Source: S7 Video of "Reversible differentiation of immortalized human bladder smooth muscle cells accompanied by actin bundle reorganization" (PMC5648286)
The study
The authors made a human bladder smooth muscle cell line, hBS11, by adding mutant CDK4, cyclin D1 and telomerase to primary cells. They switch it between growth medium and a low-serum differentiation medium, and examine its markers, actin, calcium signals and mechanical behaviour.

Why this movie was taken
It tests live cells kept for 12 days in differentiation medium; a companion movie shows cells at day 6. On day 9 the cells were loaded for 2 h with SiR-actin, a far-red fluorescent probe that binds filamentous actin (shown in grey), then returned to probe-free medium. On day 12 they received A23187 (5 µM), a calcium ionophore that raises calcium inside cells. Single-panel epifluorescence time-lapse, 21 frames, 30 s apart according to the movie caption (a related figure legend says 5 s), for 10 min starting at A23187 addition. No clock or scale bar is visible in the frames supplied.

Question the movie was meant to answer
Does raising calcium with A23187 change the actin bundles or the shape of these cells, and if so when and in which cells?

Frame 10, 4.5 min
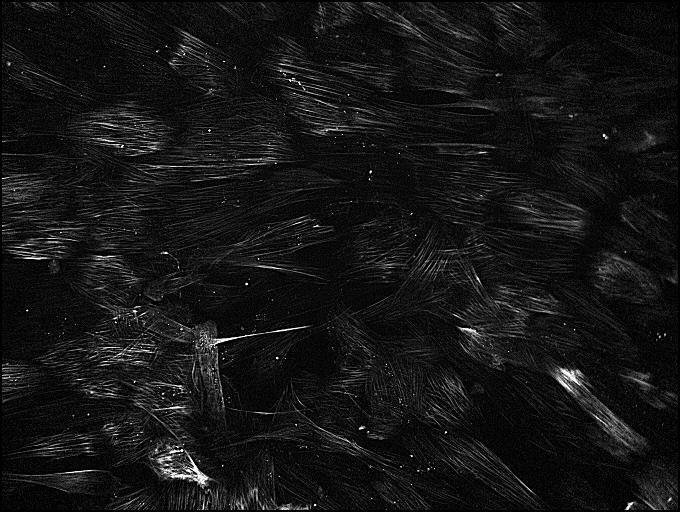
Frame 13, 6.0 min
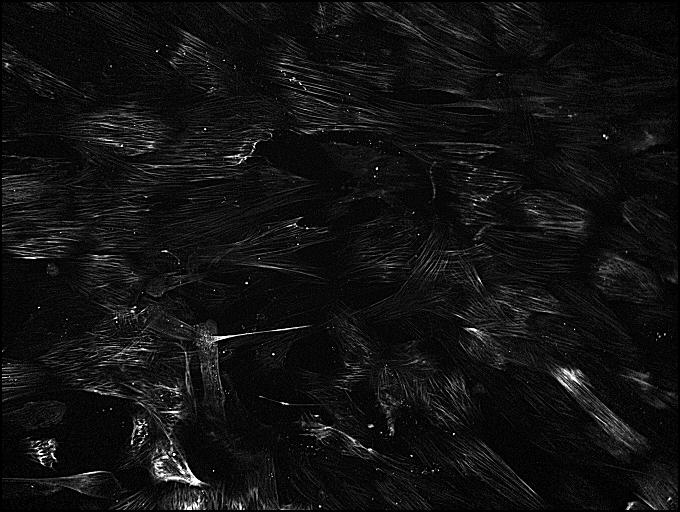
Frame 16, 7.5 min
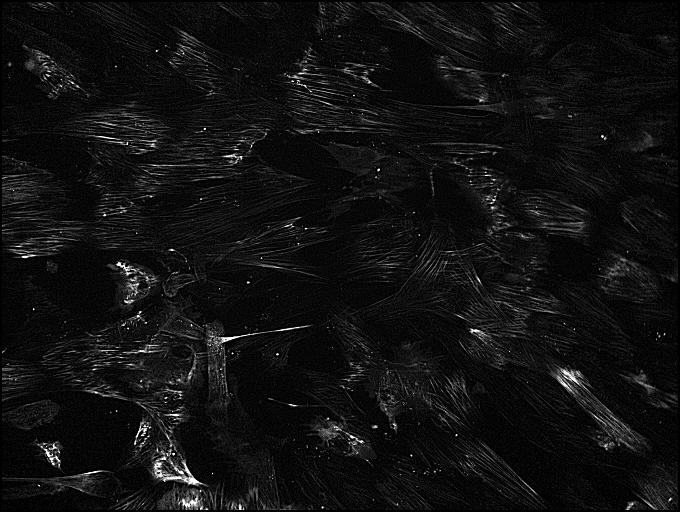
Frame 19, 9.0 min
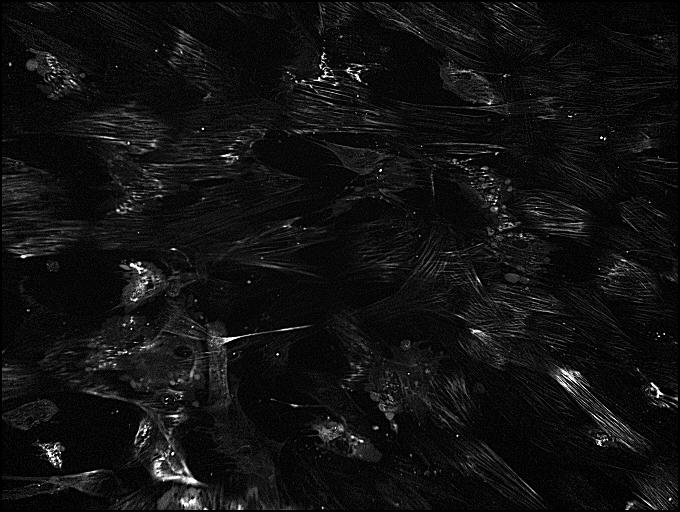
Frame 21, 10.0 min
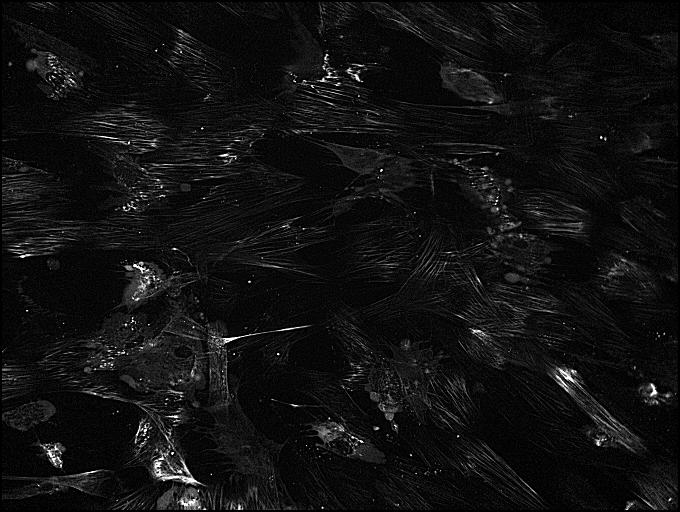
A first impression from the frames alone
Cells release one after another over minutes, partly between neighbours, although the ionophore needs no receptor. Frames: almost all cells hold for about 4 min, then release at different times, from 4.5 min (dense cell) to about 9.0 min (right edge). Around the strap, the releases fall in nearby cells one after another: dense cell, lower-left cell, the strap's neighbour, then the cell above. Distant cells also release with no visibly collapsing neighbour. Known: A23187 carries calcium across any membrane, so a receptor difference is not required. Inference: each cell may have its own threshold of pull against anchorage, and one release may load or unload the next, a mechanical cascade laid over cell-autonomous failure. Uneven mixing or calcium load could also stagger the timing.

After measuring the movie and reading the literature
Muscle cells let go at different times
After a drug that raises calcium in cells, the cultured bladder muscle cells in one movie stay nearly still for about four minutes, then let go abruptly in 22 mapped regions at different times over about four more minutes; nearby regions tend to let go at similar times, but the movie cannot show that one collapse triggers the next.

What cannot be tested comes first: this is one movie, with no calcium, force or adhesion readout, so the cause of the staggering stays open, and the tests that a cascade needs did not come out for it.

The staggered release itself is real. For the first eight intervals less than 0.1% of textured area changes. Then bundles recoil abruptly, leaving knobbed ends and black gaps. Of 22 mapped regions, 21 first release between 4.5 and 8.0 min, median 6.0, and one at 10 min, possibly the same edge cell as an earlier one. The right edge starts at 8.0, not 9.0 min. About 40% of textured area releases. The one day-6 field given the drug shows no collapse, though only 68% of it could be measured.

The wait is nearly still. Several regions creep 1-3 px, and no clear shortening separates areas about to release from those that never do. Tension held by anchorage and then lost would fit, but is inferred. The authors propose that attachment opposes contraction when explaining why carbachol fails, and show that alpha-SMA-rich cells respond. Fig 6A already shows one crop intact at 4 min and retracted at 6. What is left as new is the spread of times.

Do neighbours matter? Adjacent regions do release closer together than shuffled ones (p=0.006; 0.010 with time-free adjacency; p<0.05 in 6 of 9 automatic settings). Merging possible fragments into 16 cells removes significance (p=0.08, 0.31), with low power. Similar timing is not causation. Regions whose neighbour released 1-2 frames earlier number 10 of 22, against 8.6 expected; 16 of 19 later regions have an earlier release nearby, against 13.6. Twenty-three of 39 never-released blocks border released area, so a neighbour's collapse is not sufficient. Two of the first events are about 355 px apart.

Two measurements go against a simple cell-autonomous threshold. Starting brightness does not predict release time (rho=-0.01), although it is somewhat higher where release occurs. A borderline left-right trend (p=0.050) leaves room for uneven drug arrival. In S5, 44 of 69 calcium peaks reach half-rise by frame 2, but by a different route than A23187. Blebs after collapse caution that late shapes may include injury.

I put about 60% on cell-by-cell latency, 18% on neighbour triggering, 17% on uneven calcium and 5% on injury. This is a modest, unreported detail of a reported contraction. Imaging calcium and traction together, then cutting one cell, would decide it.

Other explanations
(1) Neighbour-triggered cascade as a real contributor (about 18%). For: adjacent regions closer in time, 2.0 vs 3.1 frames, p=0.006; Delaunay 2.15 vs 3.08, p=0.010, plane removed p=0.019; automatic regions without hand labels, 6 of 9 threshold/size settings p<0.05, the other three 0.057, 0.082, 0.23 (small settings may count pieces of one cell). Strap sequence at frames 10 to 15. Against: p=0.04 without the last event; merged cells (16) p=0.08 and 0.31, low power. Directional tests, which a cascade needs, show no clear excess: neighbour released 1-2 frames earlier 10 of 22 vs 8.6, p=0.29; later regions with an earlier neighbour 4-19 per setting vs 3.3-19.8 expected. 
(2) Uneven ionophore arrival or calcium rise (about 17%). For: borderline left-to-right trend, 0.7 frame per 100 px, R2=0.27, p=0.050; removing it abolishes the distance-time correlation (r 0.27 to -0.02). It also would make neighbours alike. Against: adjacency survives the plane fit (p=0.04, 0.019). S5 calcium reaches half-rise by frame 2 in 44 of 69 peaks, but by another route. 
(3) Calcium injury or adhesion cleavage as main cause (about 5%). For: blebs. Against: blebs are seen after collapse; day-6 field spared. 
(4) Imaging artefact: not supported.

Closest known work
Nearest opened: PMC5648286, same movie: reports the contraction, its minutes-long delay in one crop (Fig 6A), the subset of responding cells and the attachment idea. Left as new: only the spread of release times across 22 regions and their modest neighbour similarity. PMC10165398 (passages opened): partial adhesion loss triggers ROCK-dependent contractility that speeds further adhesion loss within one cell; could explain abruptness, but different cells and trigger (Accutase/EDTA). Abstracts only, not opened: PMC6701129 (delayed alpha-SMA-mediated pericyte contraction in ischaemia), PMC9299844 (complex contraction of cardiomyocyte monolayers on rigid substrates), PMC10511242 (force propagation between two epithelial cells), PMC8330899 (real-time contraction of single stellate cells).

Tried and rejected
Drift, duplicated frames, saturation: not the cause. Correlation to baseline alone: rejected, decays in S6 through 1.75 px drift and noise. Distance-time correlation as proof of cascade: gone after plane removal. Earlier-neighbour counts: no clear excess. Pre-release shortening: not distinguishable from never-released areas. Starting brightness as predictor of release time: none. Merged list: no significant neighbour effect but low power. First flow script did not finish its S6 part.

